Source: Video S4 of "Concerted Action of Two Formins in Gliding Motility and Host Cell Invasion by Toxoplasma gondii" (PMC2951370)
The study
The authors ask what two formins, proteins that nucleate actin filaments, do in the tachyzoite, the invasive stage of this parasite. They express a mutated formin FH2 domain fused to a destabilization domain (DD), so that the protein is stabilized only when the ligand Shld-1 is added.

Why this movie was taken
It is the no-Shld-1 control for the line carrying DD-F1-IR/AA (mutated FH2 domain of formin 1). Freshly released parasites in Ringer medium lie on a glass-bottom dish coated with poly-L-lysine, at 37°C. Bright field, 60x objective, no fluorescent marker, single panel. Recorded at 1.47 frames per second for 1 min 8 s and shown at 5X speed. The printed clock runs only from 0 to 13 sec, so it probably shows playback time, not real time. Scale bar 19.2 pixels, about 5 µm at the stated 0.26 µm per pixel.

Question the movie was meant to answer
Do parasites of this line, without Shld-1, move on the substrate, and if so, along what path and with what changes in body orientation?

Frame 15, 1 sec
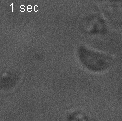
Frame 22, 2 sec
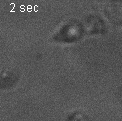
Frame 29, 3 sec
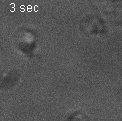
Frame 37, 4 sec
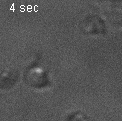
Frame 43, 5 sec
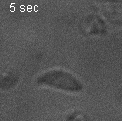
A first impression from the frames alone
Helical cycles close into an anticlockwise, roughly five-sided orbit that is nearly retraced. Seen: landings five cycles apart have very similar headings (frame 15 with 56, 23 with 68, 32 with 74), so the net turn is about one fifth of a circle to the left per cycle. Legs 32 and 74 overlap to within about a quarter of a body length, while the other pairs are displaced by around half a body length or somewhat more. Each slide curves the opposite way, to the right. Established: helical gliding is usually described as corkscrew progress along a fairly straight path, and circular gliding on glass as anticlockwise. Inference: this may be a hybrid mode, in which a large left swing per cycle and a small right slide add up to an orbit. Circular and helical gliding could then be ends of a continuum set by how far the rear swings. Following its own adhesin trail is a more speculative alternative.

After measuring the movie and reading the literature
One flip-gliding parasite loops left, not five-sided
One Toxoplasma parasite moving by repeated slide-and-flip steps turned left in all nine steps measured and went around about twice in a loop seven micrometres in radius, but the turns were too uneven to make a five-sided figure and it did not retrace its own track.

This is one parasite in one movie, and the test that would matter most, the same measurement in other helical gliders, could not be run: none of the four other movies contains one. S5 shows a single incomplete roll that goes left about 50 degrees and comes back.

A Toxoplasma tachyzoite gliding helically repeats a short routine: it slides on its side, rolls, lifts part of its body and flops down again. The first reader proposed that here the routine adds up to a five-sided anticlockwise orbit that is nearly retraced.

The orbit is real. I outlined the parasite and read its heading in frames where it lay flat. In nine of nine cycles it turned left, by 52 to 115 degrees (mean 83, SD 25), and so went round about twice. The landing points lie on a circle of about 7 micrometres radius and advance anticlockwise at every step. Static objects do not drift. All nine slides turn right, by about 20 degrees, part of which may be the view of a rolling crescent; all nine swings turn left, by about 103 degrees.

The regular geometry is not. The three quoted pairs match within 13 degrees, but the other two pairs five landings apart differ by 57 and 76, and the mean gives 4.35 landings per circuit. Nor is the path retraced: outlines of the quoted pairs overlap by 6 to 20 percent. Landing centres five apart are closer than in shuffled cycles, but that lag was picked afterwards and heading closure is no better than chance. Trail-following has little support, although bright field cannot show trails.

The parts are known. The nearest paper that I opened describes helical gliding as a clockwise arc with a half roll and a flip back onto the left side, and circular gliding as anticlockwise. The slides here fit the first, the circular glider in S1 the second. My inference, untested, is that the loop is what remains of two unequal turns of fixed handedness. A continuum with circular gliding would need cells with different swings, and RICM finds that the two modes adhere differently.

The source paper scores helical gliding as normal or abortive, without describing paths in the passages and figures that I checked. Fig 2F shows multi-lobed looping trails captioned as circular and helical, which may or may not be such orbits. What is left is the size and sign of the turn in this cell. The original 1999 description and a 2020 kinematic study were unread, so I do not claim priority.

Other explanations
(1) A hybrid mode, or a continuum between circular and helical gliding (about 10%). For: the loop has the same sense as circling in S1. Against: all 9 cycles include a roll and flip and a right-turning slide, which circular gliding lacks; no intermediate cell was seen; RICM in another study finds different adhesion in the two modes. Test missing: many cells with different swing angles.

(2) Following its own adhesin trail (about 3%). For: lag-5 centroids are closer than in shuffles (post hoc, p about 0.002). Against: IoU 0.06-0.20 for the quoted pairs and the rounds are offset; a trail is invisible in bright field. Test missing: trail stain.

(3) Turn signs random, looping by chance (about 5%). Against: 9 of 9 left (two-sided sign test p about 0.004) and closure rarely reached in random-sign simulations. Caution: cycles of one cell are not independent, so the p value says nothing about other cells.

(4) Local causes such as neighbours, flow or an uneven dish (about 7%). Against: static objects do not drift and turns also occur away from objects. Not excluded: no flow marker exists, and some landings are close to the neighbours.

(5) Mirrored image: would reverse handedness; unlikely, since S1 circles anticlockwise as published.

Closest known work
Nearest opened: PMC3906025 (Leung 2014, passages). Same: circular gliding anticlockwise; helical gliding a clockwise arc with 180-degree roll, then a flip back onto the left side. Different: it says the apical end lifts; no net turn per cycle in the passages read. What is left as new: the size and constant sign of the net turn (+83 degrees, 9 of 9 cycles, 1 parasite) and the closed loop it makes.

PMC11631758 (Hueschen 2024, passages): helical starts from left-side contact, circular from right-side contact, both from one actin state; no looping helical path in the passages read.

PMC9839348 (eLife 2022, passages): describes the helical cycle, citing Hakansson 1999.

PMC6372287 (Tosetti 2019, passages): RICM adhesion differs between circular and helical gliding; no net turn in the passages read.

PMC5242020 (BMC Biol 2017, passages): trajectory length and speed for 20 cells; no turn angle in the passages read.

PMC11934331 (passages): 3D motility, nothing relevant.

NOT READ: Hakansson 1999 (the id tried, recalled from memory, was not in the open collection) and Pavlou 2020 (not found). Either may already show or measure this.

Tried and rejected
Five-fold symmetry (3 of 5 pairs match; the other two are off by 57 and 76 degrees; 4.35 landings per circuit). Four-fold symmetry (6 of 6 four-back pairs fall 33-80 degrees short). Retracing (IoU 0.06-0.20 in the quoted pairs). Better-than-chance heading closure (p about 0.10). Alternation of large and small turns (lag-1 r = -0.53 on 8 pairs, too few to claim). Stage drift (0.6 px or less). Repeat in S5 (no completed cycle, net turn about zero). Lifted frames segment badly (for example 10, 35, 62), so only flat frames gave headings.

